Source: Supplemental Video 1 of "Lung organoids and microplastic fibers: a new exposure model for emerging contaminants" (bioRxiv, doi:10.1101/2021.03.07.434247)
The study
The authors grow human lung airway organoids from adult stem cells in healthy lung tissue taken from patients having surgery for spontaneous pneumothorax. They culture them with polyester microplastic fibers collected from a tumble-dryer filter and examine the organoids by microscopy and gene expression.

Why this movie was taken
It is cited in the basic description of the organoids, before the fiber experiments, so these are most likely untreated controls, although the caption gives no treatment. It is a single-panel transmitted-light recording of live organoids, with no fluorescent marker; the colour is not a stain signal. The round bodies are the organoids, which the paper describes as having an inner cavity and a typical diameter of 200-300 µm. Whether they are in Matrigel or in suspension here is not stated. There are 151 frames; the frame interval, total duration and magnification are not given, and there is no printed clock or scale bar.

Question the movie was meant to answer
What do live organoids look like over time, and is there any movement in or around them; if so, where and of what kind?

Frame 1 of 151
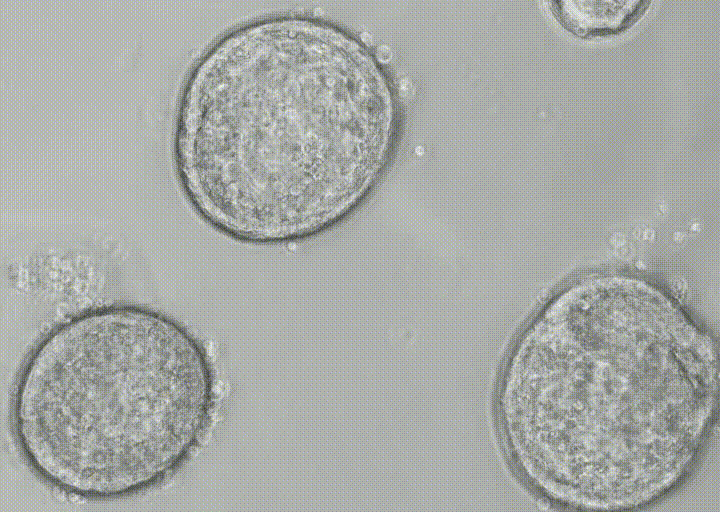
These airway organoids are hollow epithelial spheres grown from adult lung stem cells, most likely basal cells, which in other airway organoid cultures divide and give rise to secretory and multiciliated cells. Tight junctions seal such an epithelium, and ion transport, including chloride secretion through CFTR, draws water into the cavity and inflates it. In matrix-embedded cultures the apical surface usually faces inward, so beating cilia stir mucus and shed cells inside; in suspension, polarity can reverse and cilia can drive fluid outside. Where movement appears, in the lumen or around the surface, could therefore hint at which way these cells face.

At the start, the organoids look intact and probably pressurised: three large ones and part of a fourth have smooth, rounded outlines with a continuous, thin-looking wall. One has a fold or indentation on its flank, perhaps local buckling or contact with a neighbour. The granular texture across each sphere could be wall cells seen face-on, luminal material, or both, since transmitted light overlays them. Small, refractile round bodies, probably shed or dead cells, cling to the outer surfaces and cluster beside one organoid; they could act as natural tracers of flow. A single frame cannot show whether cilia are present or beating.

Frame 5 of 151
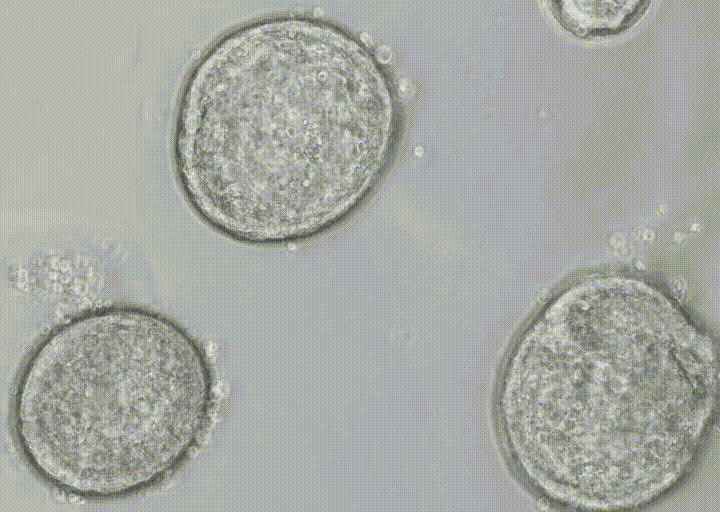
Material inside the upper organoid is being carried within its cavity while the epithelial wall holds still. The cluster of small round bodies on the side away from the inner crease climbs a short way, changing arrangement as it goes, and separate bright bodies stand out above and below it. Shed cells or mucus-bound debris carried by luminal fluid would fit this, and multiciliated cells with inward-facing apical surfaces are a plausible driver. The path is still too short to show whether the contents circulate, and no cilia are resolved.

The bodies clinging to the outer surfaces, and the cluster beside the lower-left organoid, keep their places. That argues against strong external flow, although matrix or adhesion could hold them. Their constancy also makes stage drift or a focus change an unlikely explanation.

A few small bodies shift inside the lower-right organoid too, but over too few frames to give a path. No organoid visibly swells or collapses.

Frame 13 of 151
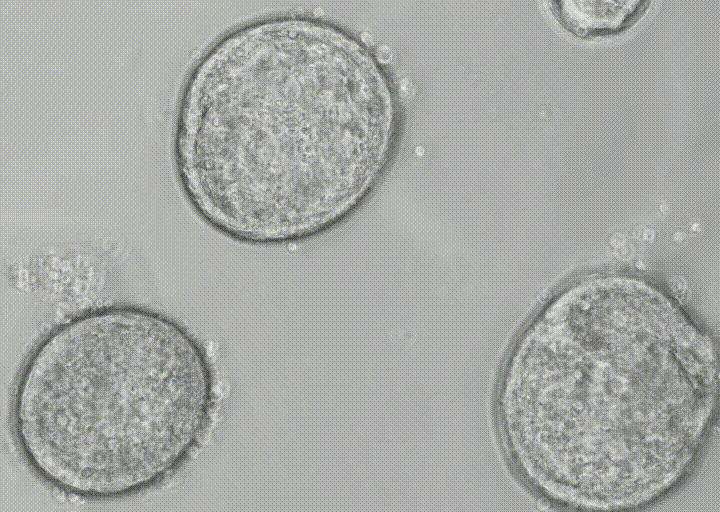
The contents of the upper organoid are turning, not just drifting one way. The cluster of small bodies climbs on the side away from the crease and begins to lean toward the organoid's upper end, while bodies along the crease side sink and those at the bottom slide across beneath. All of this movement lies within a rounded region about half as wide as the organoid, set toward the crease, whose rim is studded with small bodies. The wall and the crease stay in place, so the epithelium itself is not rotating.

Opposite motion on opposite sides means counterclockwise rotation, which simple settling cannot produce. In other airway organoids, inward-facing multiciliated cells stir the lumen, and mucus can bind shed cells together, so ciliary beating is the likely driver, though no cilia are resolved.

The lower-right organoid is also active: a few small bodies near its upper side slide toward the fold. Bodies on the outer surfaces hold position, giving no sign of external flow.

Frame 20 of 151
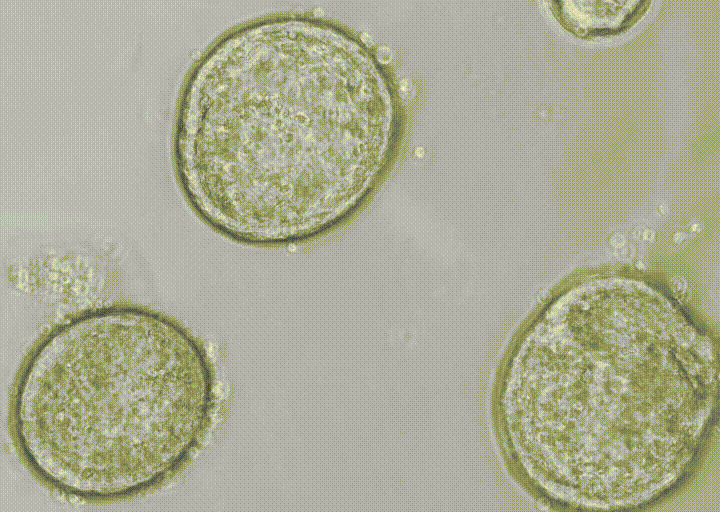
The rotating contents of the upper organoid now carry the cluster over the top of its path. The bodies that had been climbing travel mainly toward the crease side and gain little height, spreading into an arc along the rounded edge of the moving region, with a few distinct bodies trailing. On the crease side bodies still sink, and beneath them others still slide the opposite way, so the turn continues all the way round.

The arc could mean that sheared fluid is drawing the cluster out. It could equally be bodies fixed in one mass of mucus, seen from a changing angle as it turns. Inward-facing multiciliated cells remain the likely driver, because the wall and its crease do not move.

In the lower-right organoid, bodies near the upper side continue toward the fold and others on that side move down, the start of a clockwise path. External bodies remain in place, and the organoids' sizes are unchanged.

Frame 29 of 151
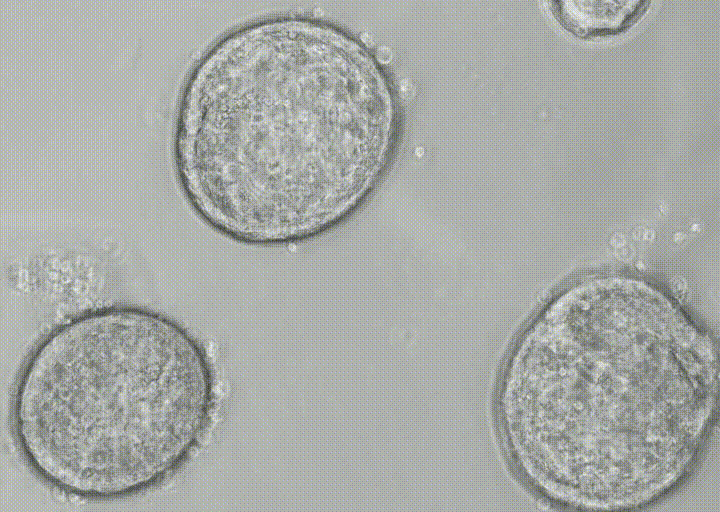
The rotating contents of the upper organoid bring the cluster round to the crease side of the cavity. Its leading bodies reach the edge beside the crease and begin to lie lower, while trailing bodies are still arriving over the top. Along the bottom a separate group moves the opposite way. The leading bodies follow the curved edge of the moving region rather than piling up against the wall, so the downward turn is part of the rotation and bodies catching in mucus at the apical surface are a less likely reading.

The persistent, shared direction strengthens the case for bulk rotation, with inward-facing multiciliated cells its probable driver.

In the lower-right organoid, a pair of round bodies near the centre separates from its starting place and slides obliquely downward toward the fold side, while bodies on that side also descend. This can be followed frame by frame and is clockwise, the opposite sense to the upper organoid. The walls and external bodies hold still, so both movements are internal.

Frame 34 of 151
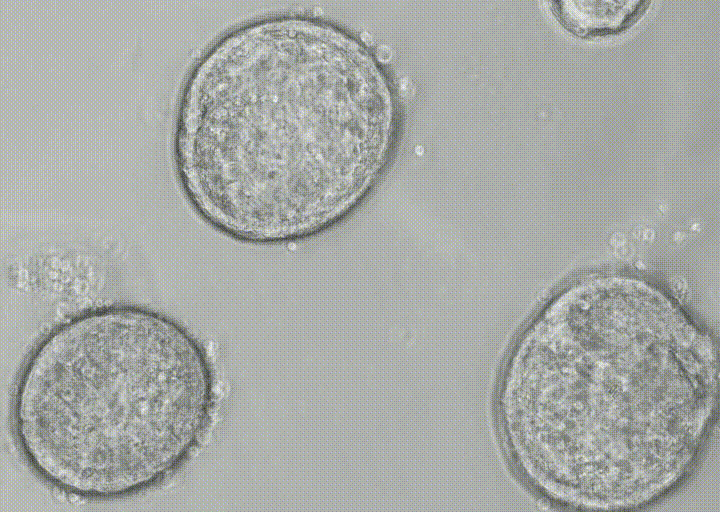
The rotating contents of the upper organoid carry the first cluster down the crease side. What looks like a packed band coming apart is a curved string of bodies spread along the edge of the moving region: its front now lies lower beside the crease, while its tail, three or more bodies in a row, still crosses the top with nearly constant spacing. Even spacing around a curve suggests that the bodies are held in a common mass, probably shed cells embedded in mucus, although locally uniform flow could carry them in step.

Some bodies change sharpness as they go round, as they would if they also moved in depth. No cilia are visible.

In the lower-right organoid, the pair of bodies that left the centre keeps sliding down and toward the fold side, so its clockwise movement persists. Walls and external bodies remain still, so the clearest movement is still luminal.

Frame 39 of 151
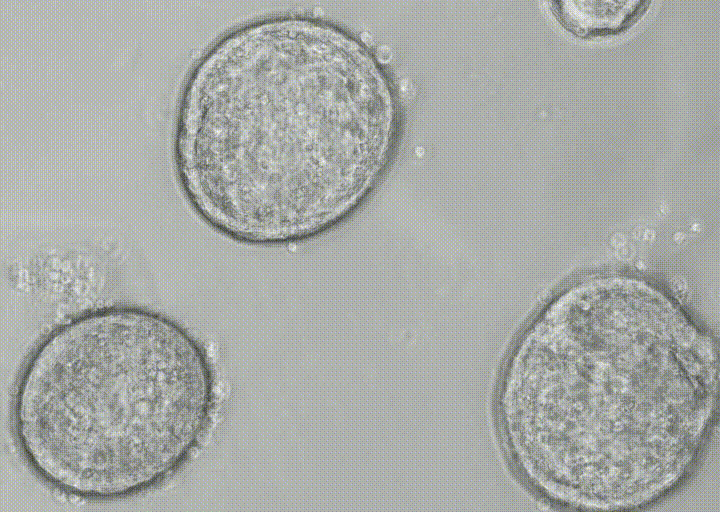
The rotating contents of the upper organoid move the cluster further down the crease side while its tail fades at the top. The row of bodies drifts on toward the crease and loses definition, its leading bodies first. Meanwhile a dense patch of small bodies gathers at mid-height beside the crease, just where the front of the cluster was heading. The fading is therefore more likely a change of depth than dispersal, as expected if the contents turn about a tilted axis and pass through the focal plane.

On the opposite side of the cavity other bodies become distinct, consistent with the rising side of the turn.

In the lower-left organoid, a group of round bodies stands out near its upper right edge, a hint of slow movement there. In the lower-right organoid, the tracked pair continues downward on the fold side. Walls and external bodies remain still.

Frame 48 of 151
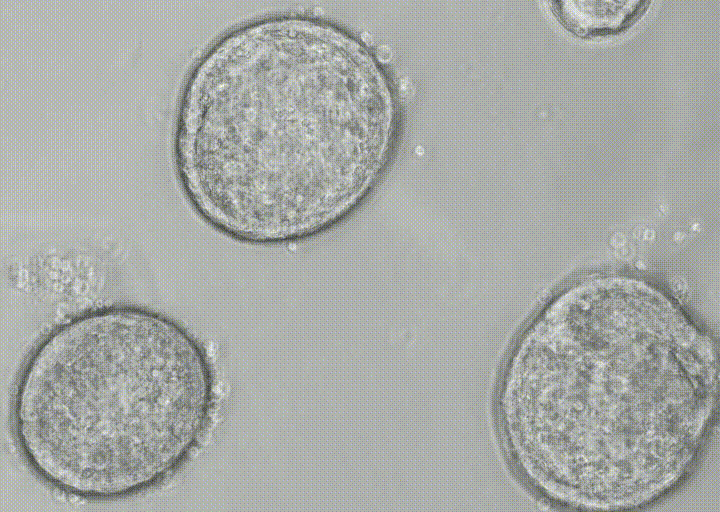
The rotating contents of the upper organoid now complete the downward part of their path. The dense patch of bodies beside the crease sinks steadily and reaches the lower crease side by the end, keeping together as a patch while single bodies sharpen and blur. Across the cavity, other bodies rise. This is the leg that had been hard to see, because the bodies here overlap the wall's texture.

The lower-right organoid's debris continues clockwise: several bodies collect low on the fold side, having come down from near the centre, while others begin to move along the top.

The lower-left organoid behaves differently. The group near its upper right edge stays together and shifts only slightly, alongside a broad patch of granular material that changes position slowly. Its contents may form one large, nearly stationary mass, with no sustained turn. All the walls and the bodies outside them hold still, so the organoids keep their volume and show no sign of driving external fluid.

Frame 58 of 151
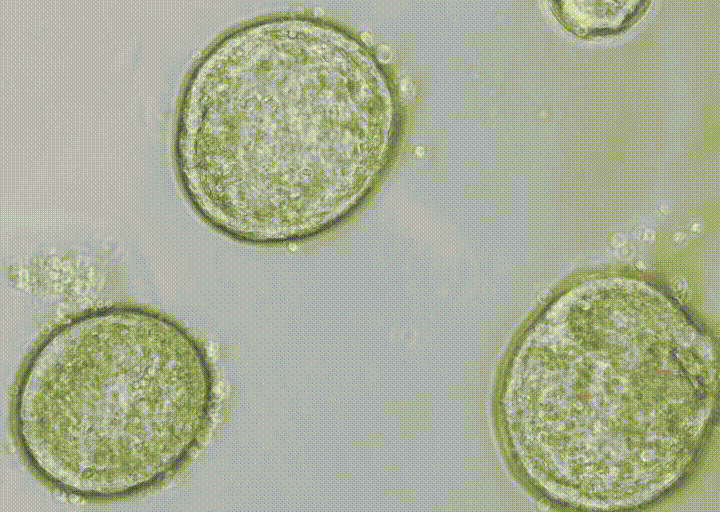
The rotating contents of the upper organoid carry two groups of debris on opposite sides at once. The first cluster, which sank along the crease side, now moves across the bottom of the cavity toward the far side. Meanwhile a second, smaller group becomes distinct near the middle, then advances over the top toward the crease along much the same route as the first, becoming less compact as it goes. Opposite motion above and below, kept in step, is what a rotating body of luminal material gives, and it makes settling or a single drifting clump untenable. Inward-facing multiciliated cells could maintain it.

In the lower-right organoid, a bright clump low on the fold side moves further down while bodies on the crown of the lumen slide toward the fold, again clockwise. Two neighbouring lumens turning in opposite senses point to a drive within each organoid rather than a shared current.

The lower-left contents shift only slightly. Walls and external bodies hold still.

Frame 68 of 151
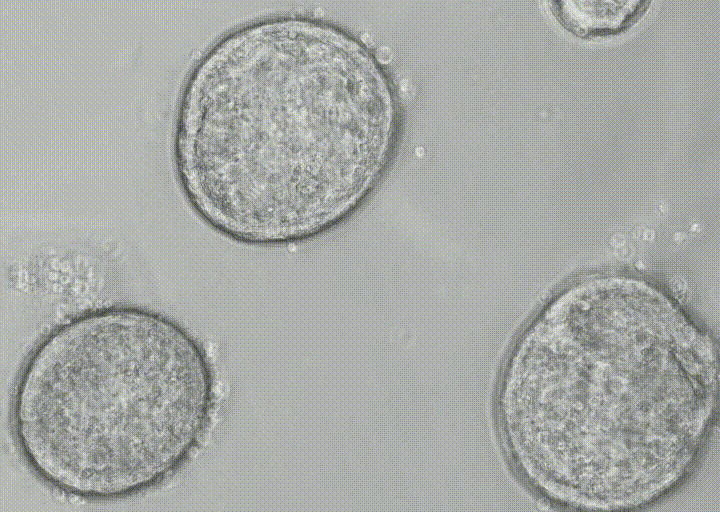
The rotating contents of the upper organoid bring the first cluster round to the lower far side. It crosses the bottom as a loose set of ring-like bodies, then comes into sharper focus low on the side away from the crease and starts upward. The second group edges on toward the crease and loses definition, much as the first did. Because the cluster can be followed from the crease side along the bottom to here, the return movement is now seen, not inferred.

Bodies look like bright rings on one part of the path and dark specks on another, so they probably pass above and below the focal plane, as in a mass turning about a tilted axis.

In the lower-right organoid, the bright clump moves from low on the fold side along the bottom and away from the fold, extending the clockwise path to most of a half turn. The lower-left contents show no net turn. Walls and external bodies stay still.

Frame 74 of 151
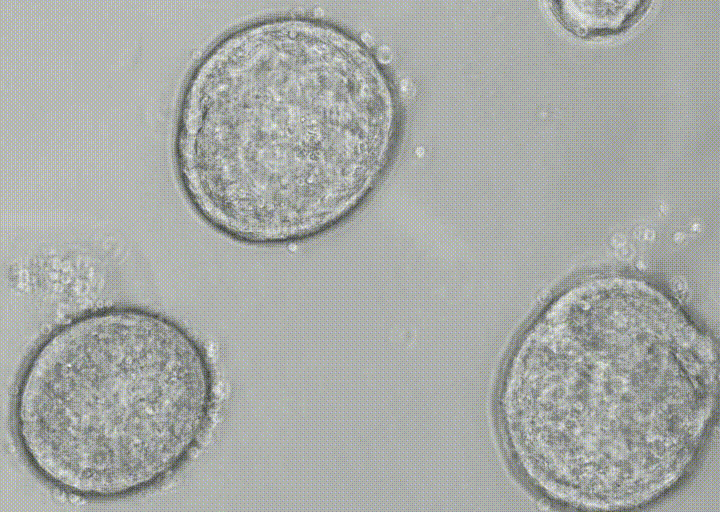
The rotating contents of the upper organoid complete a full turn. The cluster climbs the side away from the crease to just right of centre, staying compact, with single bodies above and below it. It is back where the first cluster lay at the start, and the bodies around it, not just the cluster, lie in nearly the same arrangement. Since it was followed down, across the bottom and up again, this is most probably the same clump, and one turn takes about 70 frames.

Freely suspended bodies at different distances from the centre would have been scrambled by shear. Their return in formation suggests a cohesive mass, probably shed cells bound in mucus, spinning as a unit. Inward-facing cilia remain its likeliest driver.

The crease, wall and external bodies hold still, so the epithelium is not rotating. In the lower-right organoid, bodies move from the bottom up the side away from the fold, the third leg of its clockwise path.

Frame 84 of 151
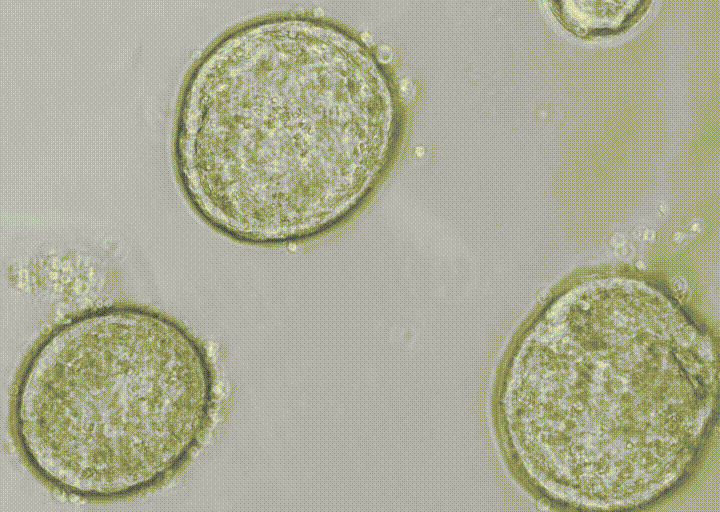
The cohesive mass in the upper organoid begins its second turn. Its densest cluster climbs, veers over toward the crease side and opens into a slanting band, with a few separate bodies behind it. The first turn showed the same opening at the same place. Because the cluster had been compact again in between, the opening is better explained by a changing view of one turning mass than by fluid pulling its cells apart.

In other work, healthy airway organoids showed a directional spin of luminal mucus attributed to coordinated ciliary beating, and organoids from patients whose cilia did not beat showed none [PMC8647008]. The same cause is likely here, though no cilia are resolved.

In the lower-right organoid, a clump now rises on the side away from the fold, so its contents also travel round, clockwise. The opposite senses make a shared convection current a poor explanation. The lower-left contents barely shift. Walls and external bodies hold still.

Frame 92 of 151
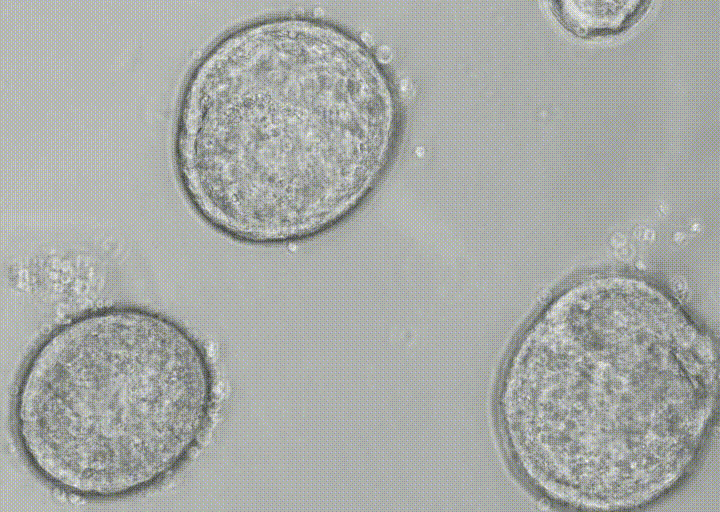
The cohesive mass in the upper organoid turns its cluster over the top again. The leading bodies advance toward the crease with only a slight rise, those at the rear follow, and the slanting band becomes a longer, flatter arc. Along the bottom, another group of bodies moves the opposite way. The whole layout repeats the one seen about 70 frames earlier, down to several individual bodies, so the mass has kept its internal arrangement through a full turn.

That argues for a gel-like body, probably mucus holding shed cells, rather than loose debris in a stirred fluid, and for a steady drive such as a persistently oriented field of inward-facing cilia.

In the lower-right organoid, the rising clump nears the top of the lumen on the side away from the fold, and other bodies move down on the fold side, so the clockwise movement continues. The lower-left organoid shows only slow shifts. Walls and external bodies hold still.

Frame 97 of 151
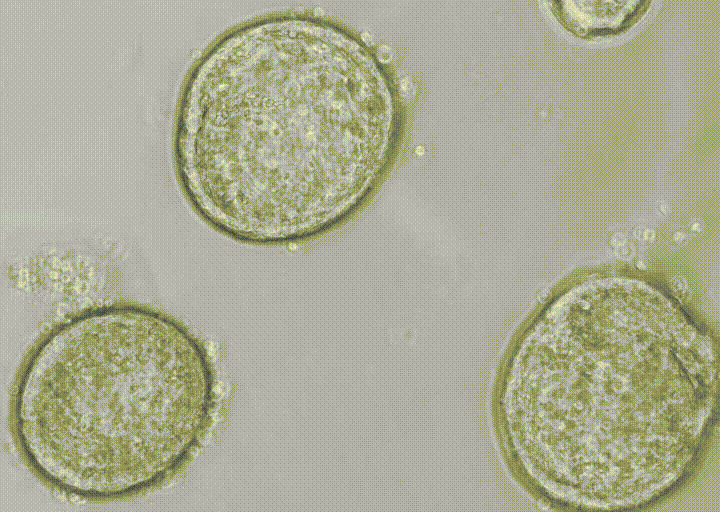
The cohesive mass in the upper organoid brings its cluster round to the crease side for the second time. The leading bodies dip below the rest as they follow the mass's rounded edge, while the rear closes in over the top, so the band slopes down toward the wall. Fluid being deflected, or bodies sticking to mucus on the wall, is not needed to explain this, since the same edge path was followed one turn earlier.

Low in the same cavity, bodies move away from the crease, the matching lower side of the turn.

In the lower-right organoid, the clump that rose on the side away from the fold now moves along the top of the lumen toward the fold. Its contents therefore go on circulating clockwise, while those above turn counterclockwise. The epithelial walls and external bodies hold still, and the lower-left contents show no sustained turn.

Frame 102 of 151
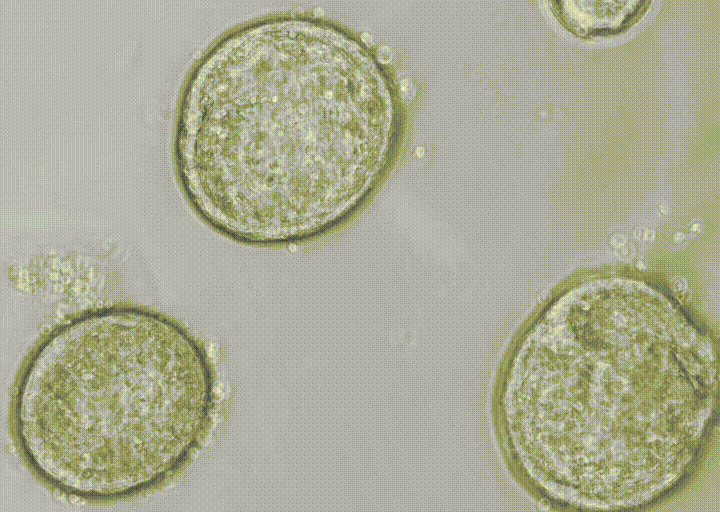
The cohesive mass in the upper organoid carries the front of its cluster down beside the crease, leaving a short row of three bodies crossing the top with nearly constant spacing. A similar row followed the cluster one turn earlier, around frame 34, with the same neighbours in the same places. The front therefore does not break up at the wall; the mass is showing the same face again. This makes it very likely that one clump, bound by mucus, has come round after about 70 frames.

Another body sharpens behind the row, but it lies outside the edge of the mass, in the gap between it and the far wall. It is not part of the row.

In the lower-right organoid, the tracked clump continues along the top of the lumen toward the fold. Walls and external bodies hold still, and steady, inward-facing cilia remain the likeliest drive.

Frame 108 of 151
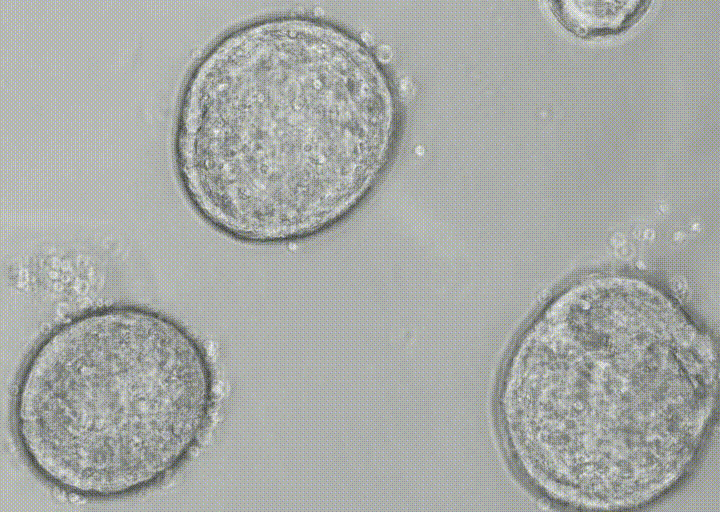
The cohesive mass in the upper organoid carries the row toward the crease, where its two leading bodies lose definition and only the last stays distinct, the order seen one turn earlier. Below them the dense part of the cluster gathers beside the crease and sinks. The repeat suggests that the mass turns about a tilted axis, so that the same bodies leave the focal plane at the same place each time.

The separate body outside the mass moves up and toward the crease side, in the same sense but more slowly than the mass's edge. Fluid in the wider gap on that side is therefore dragged round too. If the fluid there lags the mass, the drive may act mainly where the mass lies close to the epithelium, on the crease side, but this is a guess.

In the lower-right organoid, the clump moves along the top toward the fold, still clockwise. The walls and external bodies hold still, and inward-facing cilia remain the likely driver.

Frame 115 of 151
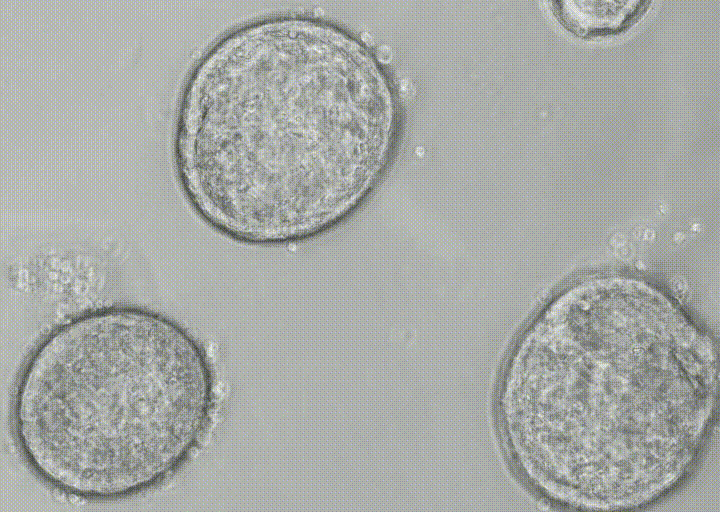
The cohesive mass in the upper organoid keeps turning, with its dense cluster now on the downward leg. The bodies beside the crease, low in contrast against the wall's texture, form a patch that sinks at mid-height, as one turn earlier. On the opposite side a line of small dark bodies climbs, the rising side of the same turn. The separate body outside the mass creeps on over the top and dims.

The absence of a bright, recognisable cluster is therefore not a pause in the movement.

In the lower-right organoid, the clump that crossed the top turns down beside the fold, so the body that seems to vanish near the centre and the one that appears near the fold belong to a continuous clockwise stream. All the organoids keep their size, and external bodies hold position. Inward-facing cilia remain the likeliest driver of both.

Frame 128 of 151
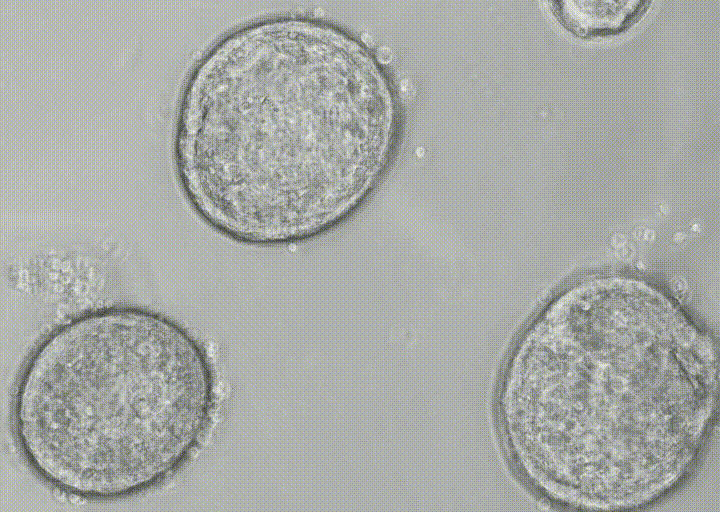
The cohesive mass in the upper organoid carries its second, smaller group over the top toward the crease, as it did around frames 48-58. At the same time the main cluster leaves the crease side and crosses the bottom the other way. The two groups keep their places on opposite sides of the mass, one turn of about 70 frames later, which is further evidence that they sit in one gel-like body rather than drifting separately. Steadily beating, inward-facing cilia would explain such regularity.

In the lower-right organoid, the tracked clump passes the fold and descends on that side, having now gone up one side, across the top and down the other. Clockwise circulation there is clear.

The lower-left contents begin to creep clockwise, far more slowly than either neighbour. External bodies and organoid sizes are unchanged, with no sign of outside flow.

